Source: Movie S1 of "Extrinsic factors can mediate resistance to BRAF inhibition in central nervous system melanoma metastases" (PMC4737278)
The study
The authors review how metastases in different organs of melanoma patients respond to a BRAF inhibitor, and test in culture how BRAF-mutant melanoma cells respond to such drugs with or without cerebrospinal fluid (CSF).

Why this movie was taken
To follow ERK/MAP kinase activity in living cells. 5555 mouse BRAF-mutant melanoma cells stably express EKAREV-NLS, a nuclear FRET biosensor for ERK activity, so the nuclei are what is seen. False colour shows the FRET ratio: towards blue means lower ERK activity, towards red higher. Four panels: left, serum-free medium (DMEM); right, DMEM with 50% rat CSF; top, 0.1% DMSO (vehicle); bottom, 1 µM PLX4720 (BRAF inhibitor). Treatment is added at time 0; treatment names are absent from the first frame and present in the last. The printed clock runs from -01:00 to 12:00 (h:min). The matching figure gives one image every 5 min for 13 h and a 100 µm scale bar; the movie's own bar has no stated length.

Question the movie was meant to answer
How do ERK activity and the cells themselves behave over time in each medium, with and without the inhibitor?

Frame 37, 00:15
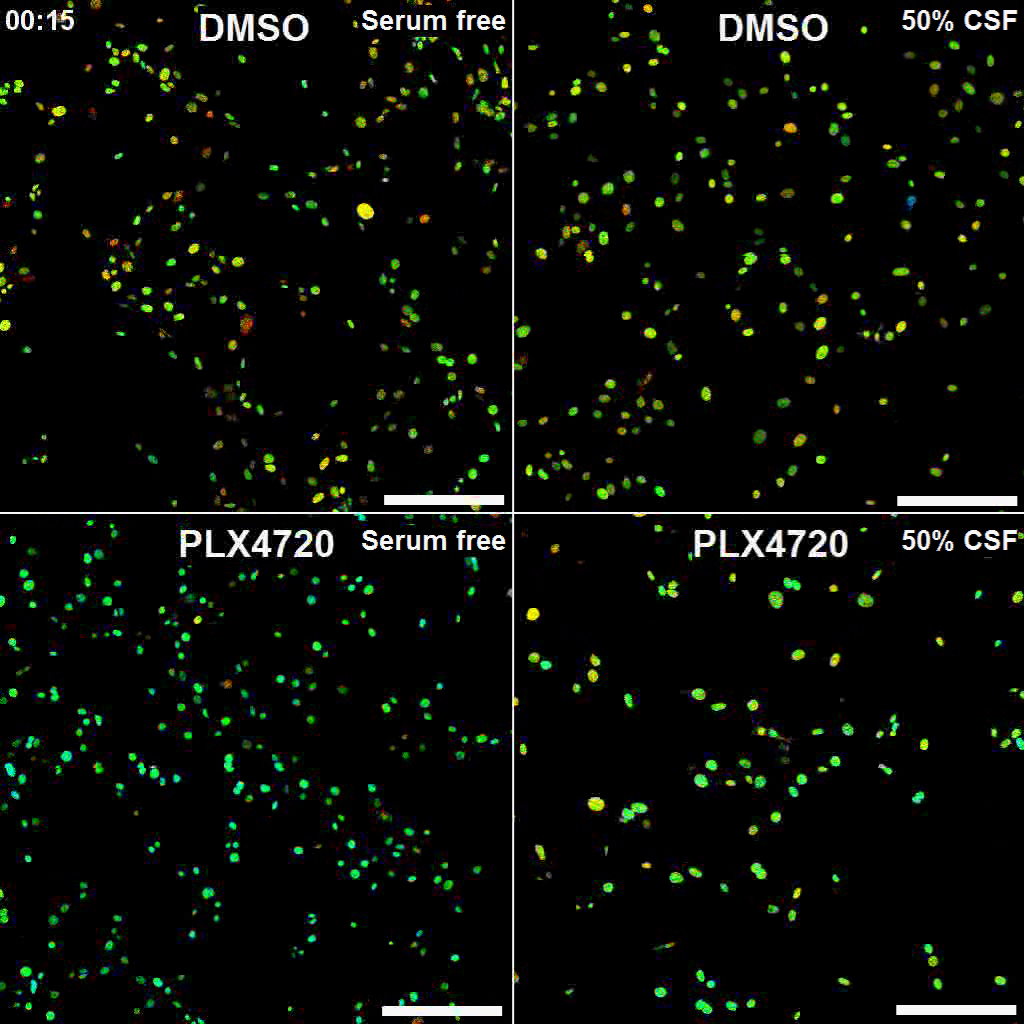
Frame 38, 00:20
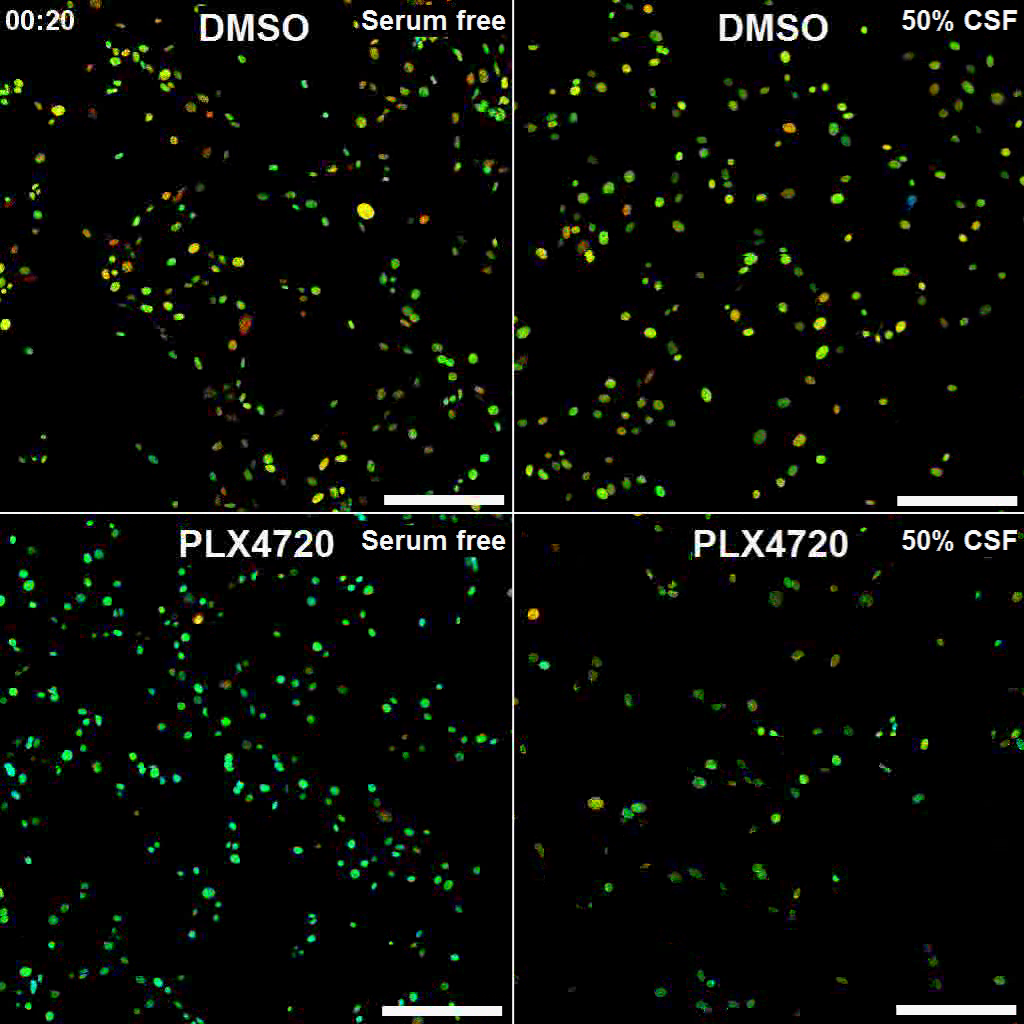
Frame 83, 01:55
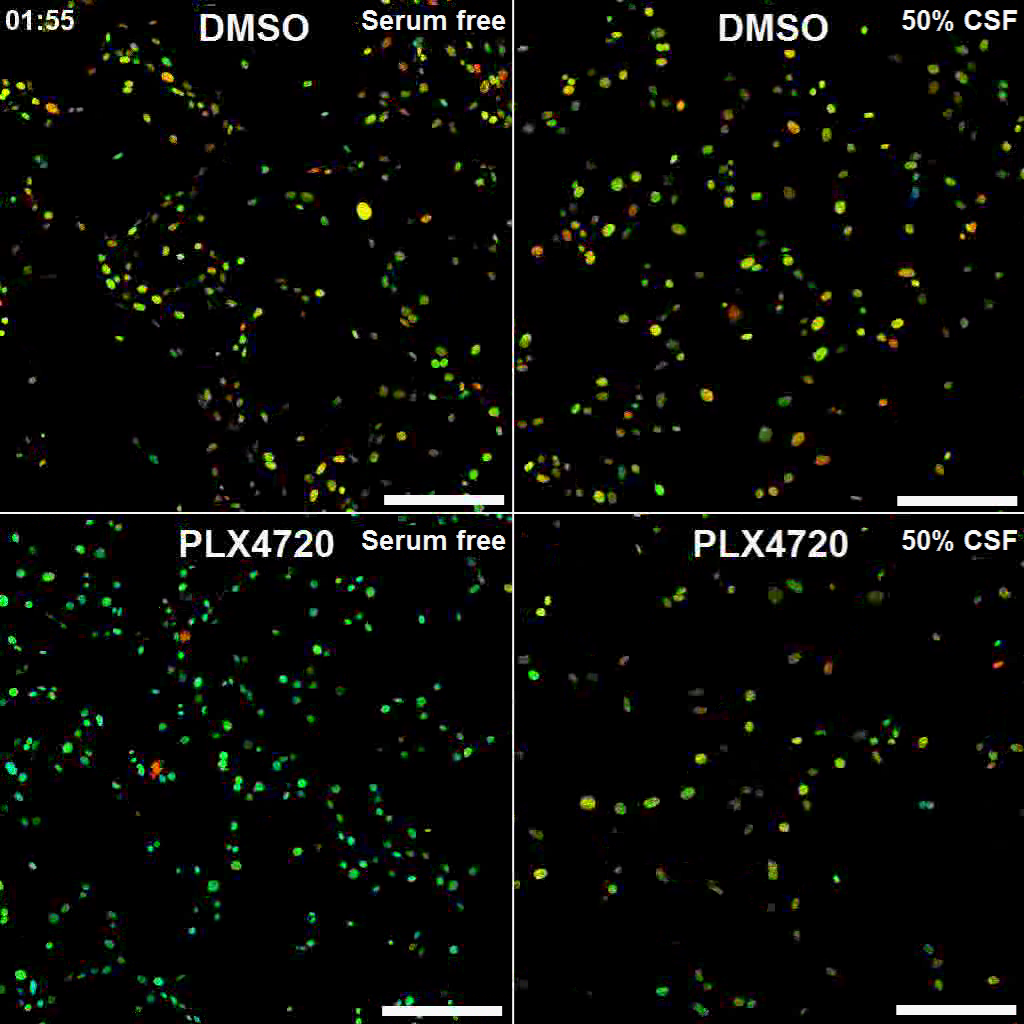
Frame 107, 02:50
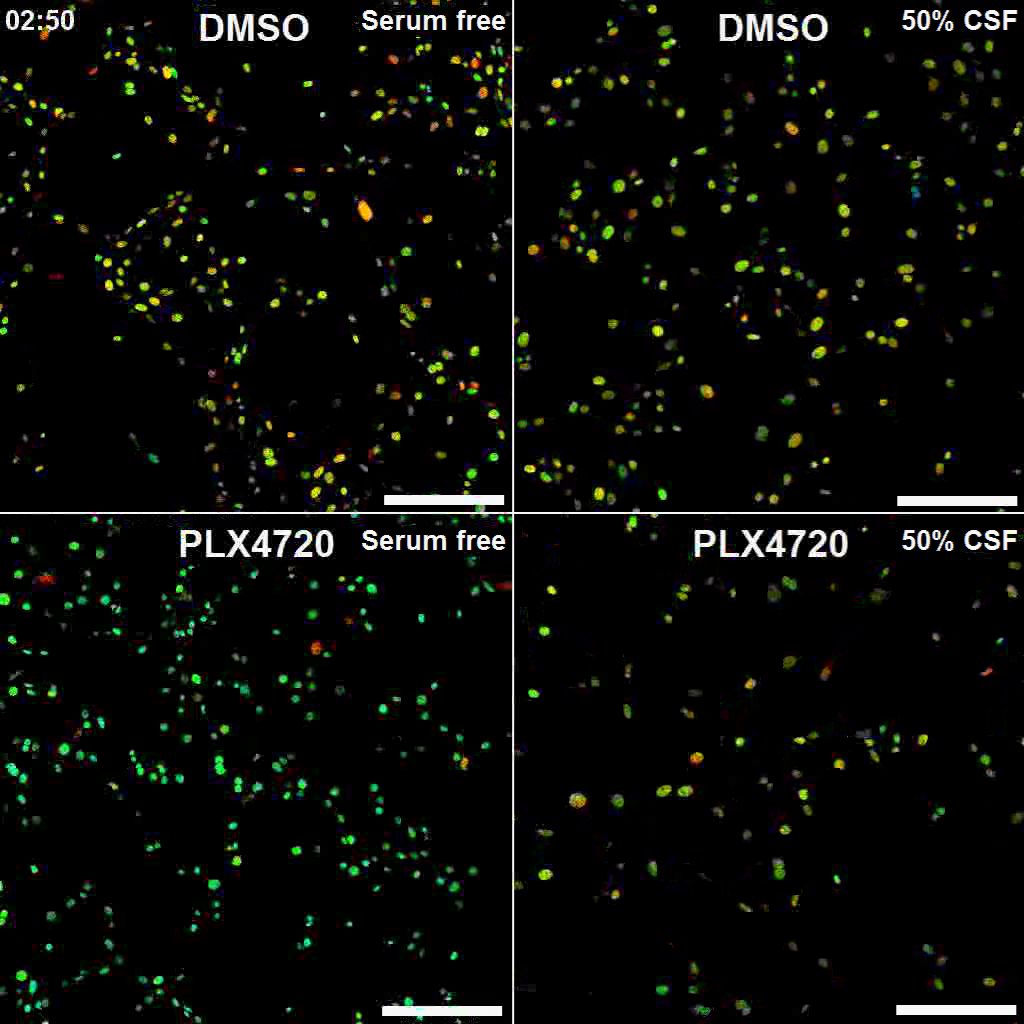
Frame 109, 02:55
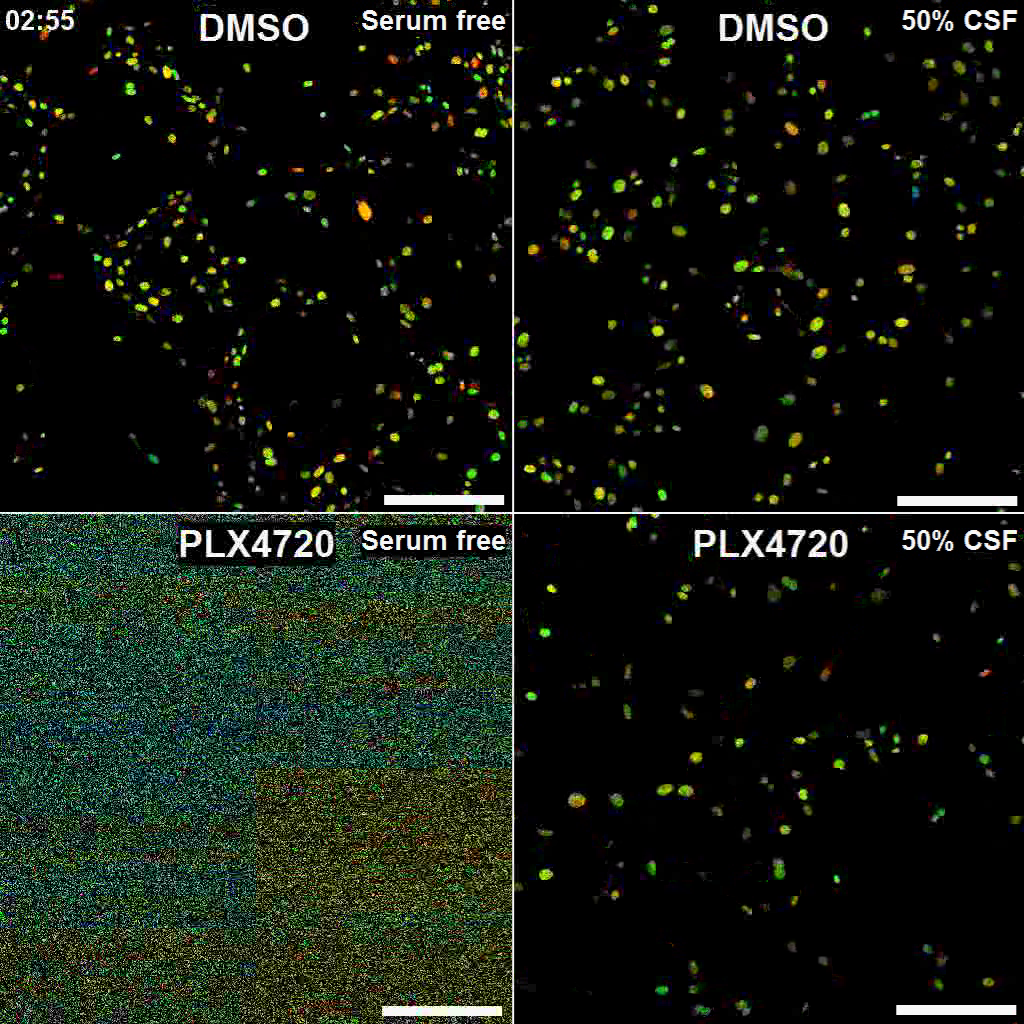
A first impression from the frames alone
CSF-treated cells rebuild ERK output within about 90 minutes of BRAF inhibition, as a second phase after an incomplete first drop. Seen: intermediate-or-higher nuclei rise from about a quarter at 00:20 to about two thirds by 01:55, then level off. Serum-free inhibited nuclei stay at the floor. Established: loss of ERK feedback on receptors, SOS and RAF can reactivate the pathway, and RAF inhibitors can activate RAF dimers when RAS is active. Inference: the timing suggests an adaptive process added to pre-existing CSF input. It seems too early for outgrowth of resistant cells, because the same nuclei rise in place. Part of the rise may be shared ratio drift, and the field dims at 00:20.

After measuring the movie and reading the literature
Spinal-fluid-treated melanoma cells partly regain ERK activity, as published
Melanoma cells in cerebrospinal fluid lose some ERK signal within minutes of a BRAF inhibitor, and many of the same cells regain part of it over about two hours; the source paper already shows this, and a slow drift also seen in untreated cells explains between a third and most of the apparent rise.

Two tests limit this finding. Nothing in the movie tests the mechanism: there is no re-dosing, pathway block or phospho-ERK time course. And the rise is not significantly larger than the drift of serum-free vehicle cells (excess 0.011, p=0.14; start-matched p=0.66).

What is seen is nonetheless clear. BRAF-mutant melanoma cells lose ERK activity when BRAF is blocked. In cerebrospinal fluid (CSF) the loss is smaller, and then partly reversed. The median nuclear hue jumps from 69 to 102 in one 5-minute step and slides back to 79 by 1.9 h and 75 by 2.8 h, while inhibited serum-free nuclei stay at 132-146. Among tracked nuclei that dropped by more than 5%, 20 of 31 in CSF regained at least half of their own loss by 2 h, against 2 of 120 in serum-free medium. The change is within cells, although only 38 of 85 starting nuclei were usable throughout.

Simply rising is not evidence: 31 of 38 inhibited CSF nuclei rose, but so did 83 of 112 CSF vehicle and 58 of 79 serum-free vehicle nuclei. Against CSF vehicle, the matching medium, an excess of 0.039 remains (95% 0.002-0.109, p=0.008). Divided by that vehicle, the population recovers from 0.89 to 0.93, with a half-time near 0.6 h, then stays flat. The abrupt dimming at 00:20 moved hue the other way, but in inhibited serum-free cells brightness and ratio changes did correlate, and many nuclei turn grey. Hue is only a stand-in for the ratio.

An adaptive response built on CSF input is therefore plausible and partly supported. The incomplete drop and later recovery are seen; feedback relief, RAS and RAF dimers are untested. Loss of free drug and slow CSF signalling remain rivals.

The paper already reports the phenomenon. It calls the reduction 'short-lived', its movie legend says CSF 'reactivates ERK', Figure 2B shows cells recovering over 1-3 h, and Figure 2C plots about 0.81 after drug, 0.88 at 2 h and 0.97 at 10-12 h. Figure 4B draws BRAF-independent input from CSF. Pooled data keep climbing, so levelling off belongs to this field. Growth-factor rescue of phospho-ERK under BRAF inhibition is also in print.

What is left is a rough half-time and a caution: Figure 2C plots no vehicle cells, so some of the apparent full recovery may be drift. With one field per condition, that caution is tentative.

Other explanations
1. Ratio drift/bleaching/focus alone. FOR: both vehicle panels rise (58 of 79; 83 of 112); excess over SF vehicle not significant; brightness correlates with ratio change in SF+PLX. AGAINST: SF+PLX dims and does not rise (2 of 120 recover half); excess over CSF vehicle, the matching medium, p=0.008; frame-38 dimming moved hue the other way. Sole cause 0.2; substantial contributor 0.8.
2. Loss of free drug in CSF (binding, metabolism, uneven mixing). FOR: could give partial block and recovery in CSF only; no re-dosing. AGAINST: drop within 5 min; binding alone should give a stable partial block (inference). Protection from dabrafenib (Fig 3A) and PI3K dependence (Fig 4A) favour signalling but measure death or cell number, not ERK. 0.15.
3. Slow direct CSF signalling unrelated to the drug. FOR: CSF vehicle also rises. AGAINST: excess over it. 0.15.
4. Outgrowth or selective loss of low nuclei. AGAINST: the same tracked nuclei rise. FOR: 47 of 85 nuclei were not usable to the end, so survivor bias cannot be excluded. 0.05.

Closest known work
Nearest: PMC4737278 (opened, source), the same experiment and result. Left as new: only a rough half-time and a vehicle-drift correction from one field.
PMC4270138 (opened; registered report tabulating Straussman 2012 values): with PLX4720, pERK 1.61 with HGF against 0.08 without; same idea of extrinsic bypass, but blots and a defined ligand.
PMC5392287 (opened): HGF partly rescues pERK during vemurafenib in G361 but not A375; BRAF/MEK inhibition induces MET and GAB1; feedback-priming logic, 24 h blots, not live cells or CSF.
PMC13158949 (opened): ARF6 active within 1 h of BRAF inhibition, and ARF6 activation speeds pERK recovery; intrinsic, no CSF.
PMC4380931 (abstract only): adaptive responses over hours to days reactivate MAPK in BRAF V600E melanoma.
Lito 2012 (PMC3713778) and PMC4402404 could not be opened; feedback-relief precedent rests on established knowledge.

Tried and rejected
Focus or dimming as sole cause (but brightness correlates with ratio change in SF+PLX). Population turnover (tracking; survivor bias remains). Pure drift: rejected against CSF vehicle, not rejected against SF vehicle. 'Most nuclei rise' as evidence by itself: dropped, because 73-74% of vehicle nuclei also rise. 'Levels off': true here after 2-2.5 h, but pooled Fig 2C keeps rising. Noise frames (02:55, 05:55) were excluded from all fits, and frames 83-85 from the tracks.

